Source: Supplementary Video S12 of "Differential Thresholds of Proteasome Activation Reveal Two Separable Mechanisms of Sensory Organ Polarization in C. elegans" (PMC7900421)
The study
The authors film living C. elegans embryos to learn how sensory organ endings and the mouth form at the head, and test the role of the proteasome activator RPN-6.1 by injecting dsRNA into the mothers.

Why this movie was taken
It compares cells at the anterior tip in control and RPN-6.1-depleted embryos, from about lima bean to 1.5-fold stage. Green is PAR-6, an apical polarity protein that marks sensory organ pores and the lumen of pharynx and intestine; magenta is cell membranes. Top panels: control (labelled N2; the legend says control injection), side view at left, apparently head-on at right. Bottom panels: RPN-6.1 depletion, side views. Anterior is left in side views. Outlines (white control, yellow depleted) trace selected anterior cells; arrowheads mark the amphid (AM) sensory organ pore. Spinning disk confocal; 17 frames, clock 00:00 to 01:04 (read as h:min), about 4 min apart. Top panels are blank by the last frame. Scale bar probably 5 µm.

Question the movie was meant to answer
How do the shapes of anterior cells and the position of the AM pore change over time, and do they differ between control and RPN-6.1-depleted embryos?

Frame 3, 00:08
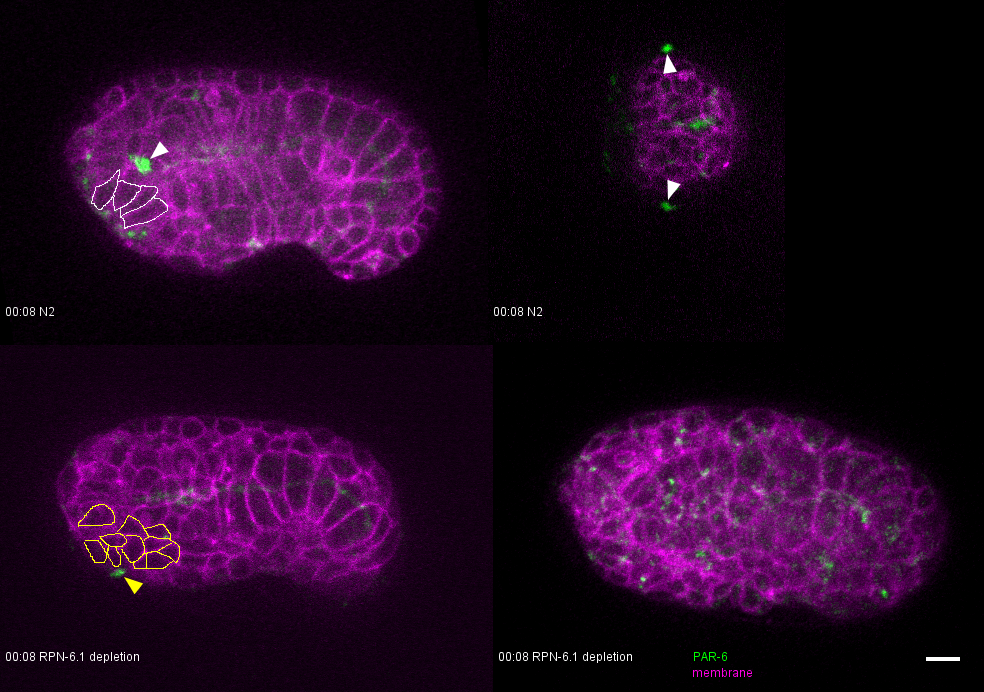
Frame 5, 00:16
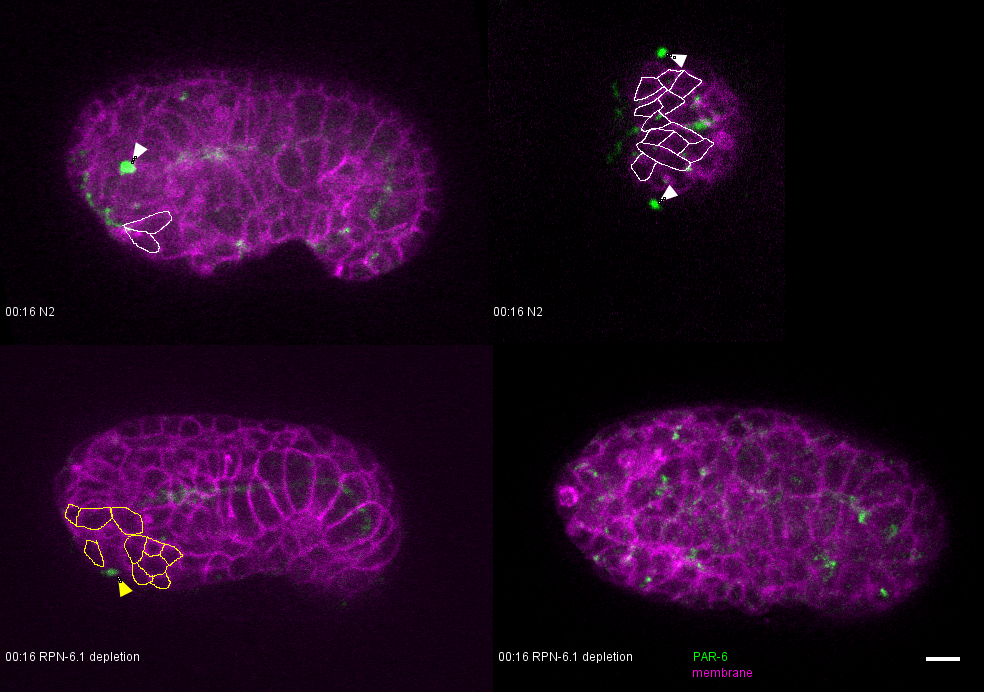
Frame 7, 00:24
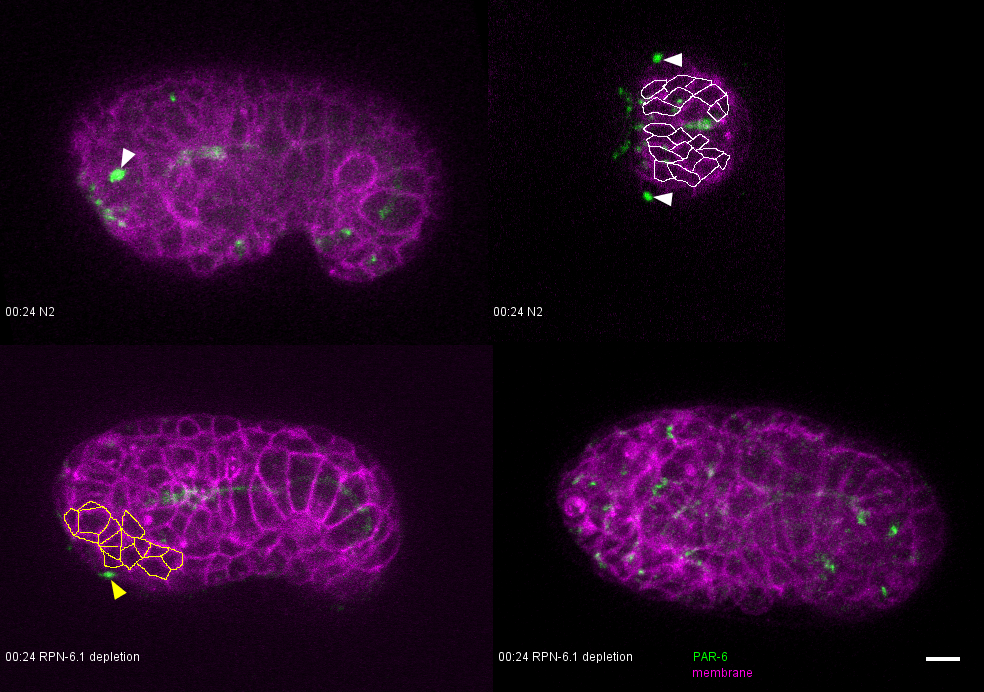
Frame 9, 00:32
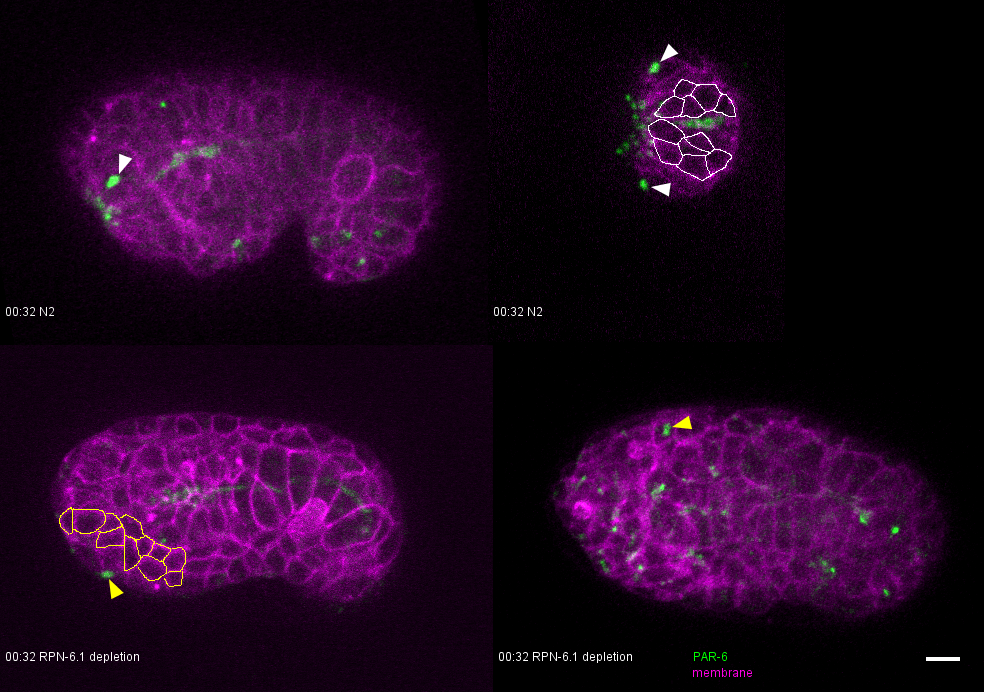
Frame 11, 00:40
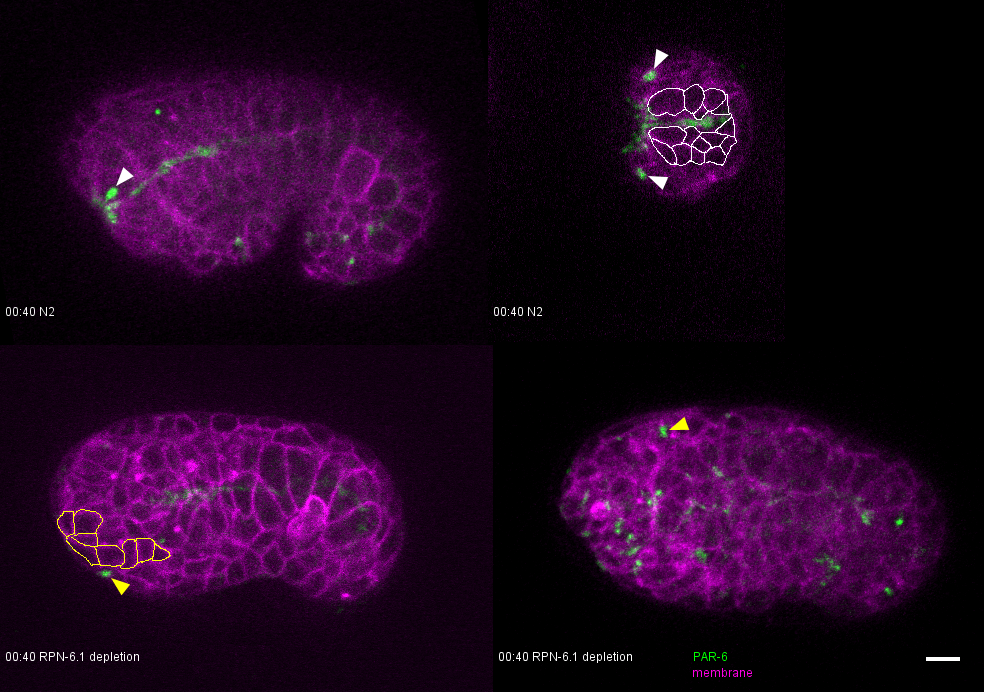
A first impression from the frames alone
A dorsal PAR-6 spot travels with the amphid pore at nearly constant spacing. Seen in frames: a faint dorsal PAR-6 spot sharpens by about 00:12 and moves forward and ventrally until about 00:52. By eye, and taking the bar as 5 µm, it moves roughly 8-9 µm, against about 10 µm for the amphid pore, and the two stay about 13-14 µm apart throughout. The back of the pharyngeal PAR-6 and the ventral PAR-6 spot near the indentation shift much less. Inference: much of the control amphid movement, including its late ventral leg, may be a shared slide of the outer head layer or a bending of the head, rather than transport specific to the amphid. The notes do not mention this spot. Its identity is unknown: another developing sensory ending, an epidermal junctional spot or a cell remnant are all possible. If the whole sheet moves, RPN-6.1 depletion may stall the sheet and the amphid would only be its passenger.

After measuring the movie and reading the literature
Dorsal spot is a known sensory pore
A small spot that moves forward together with the main head sense-organ opening in the worm embryo is most likely the opening of another sense organ, the deirid, which the authors circle in a companion movie; its steady distance from the main opening held in two of three unmanipulated or control embryos measured, so the two do not move as one rigid unit.

What could not be tested comes first: there is no 3D stack, no deirid marker and no epidermal marker in this embryo, so identity and mechanism are inferences.

As the embryo's skin closes over its head, sense-organ openings move toward the mouth. A small dorsal PAR-6 spot moves in the same direction as the amphid pore. It is present in 14 of 14 frames and travels 8.2 µm. Until the amphid merges with the mouth cluster at frame 12, the spot moves 7.7 µm, the amphid 7.9 µm, and they stay 13.4 ± 0.5 µm apart. The outline barely shifts and the excretory pore drifts slightly the other way dorsoventrally, so whole-embryo drift or roll is unlikely. But the step-by-step correlation is under 0.5, so the pair is not rigid.

The spot is most likely the anterior deirid pore. The authors say deirids polarize PAR-6 without showing data, and circle them in Video S1. A matching spot lies over labelled epidermis behind the front in Videos S3 and S4.

That the amphid is a passenger of the skin is the paper's own model, supported by their ablations, and Fan et al. reported it in 2019. A deirid riding the same sheet would fit it, although head bending surely contributes some of the motion: the pharynx also moves roughly 3 µm forward.

The constant spacing fails as a rule. It held in 2 of 3 control or wild-type embryos (S12; S3 at 13.6-14.3 µm). In the S8 control it grew from 13.0 to 16.6 µm during transit and to 21.5 µm later; in 1 modestly depleted embryo it grew from 11.1 to 16.8 µm. Growth in a control means no depletion effect can be claimed.

The idea that RPN-6.1 loss stalls the whole sheet is contradicted for modest and moderate depletion: the drawn epidermal margin advances in both depleted embryos of Supplementary Fig. S1, the text says so, and the spot moved 7-8 µm in 2 of 2 S8 depleted embryos tracked. The strongly depleted S12 embryos gave no reliable track. One ablated embryo, where spot and amphid each moved only 1.9 µm, leans the other way, but its excretory pore moved a similar 2.9 µm.

Figures 1-7 and Supplementary Figures S1-S3 contain no deirid track that I could see. What is new is therefore only a few distances for a structure the authors already identified. Interest is low.

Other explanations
Whole-embryo roll or drift as main cause (about 7%): outline nearly fixed, excretory pore goes slightly dorsal while the spot goes ventral.
Head bending or elongation as a contributor (about 60%): pharyngeal lumen also shifts roughly 3 µm forward; not separable in 2D.
Similar displacements of two independently moving pores (about 25%): favoured by weak step correlation and S8 spacing growth; against, both appear to be epidermis-associated.
Debris or cell remnant (under 3%): recurs at the same place in several embryos. CEP or another mouth sensillum (under 4%): those converge on the mouth, this does not.
RPN-6.1 depletion stalls the whole sheet (under 10% for modest/moderate; open for strong): Supplementary Fig. S1 shows the drawn epidermal margin advancing in 2 of 2 depleted embryos while AM is impaired, and the text agrees. In S8 the spot moves in 2 of 2 depleted embryos tracked: modest about 8 µm by frame 19, strong row 4 about 6.7 µm by frame 22.
For a stall: in one S4 ablation embryo spot and ablated-side AM each move only about 1.9 µm. But its excretory pore moves about 2.9 µm, similar size, so this could be general slow development. In the second, the spot moves about 4 µm ventrally and the ablated AM about 5 µm, so AM is not immobile in image coordinates there.

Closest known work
PMC7900421 (source, opened): names and circles deirid pores with PAR-6, and shows that AM is towed by the epidermal sheet. Same: marker, identity and mechanism. Left as new: only the numbers for deirid displacement and AM-deirid spacing.
PMC6400498, Fan et al. 2019 (passages opened): nearest independent paper; AM tip attached to hyp5 and carried forward, lost after elt-1 RNAi. The passages returned contain no deirid measurement; not read in full.
PMC4764590 (search opening only): 3D untwisting and tracking of seam cells and neurons; not opened, could contain related tracks.

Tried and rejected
Green-minus-red tracking lost the spot over bright VAB-10 (some S3 frames, S4 ablated rows); the S4 ablated spots were redone on green alone. S9 row 2 track jumped to a brighter neighbour and S9 is not used for numbers. S1 spacing not measured because the embryo rolls. In the depleted panels of the main movie only a weak candidate was found, so no stall test there. First arrow reading for S8 was approximate; replaced by arrow tips in a check, with other shapes that the detector picked up ignored and late control positions approximate.

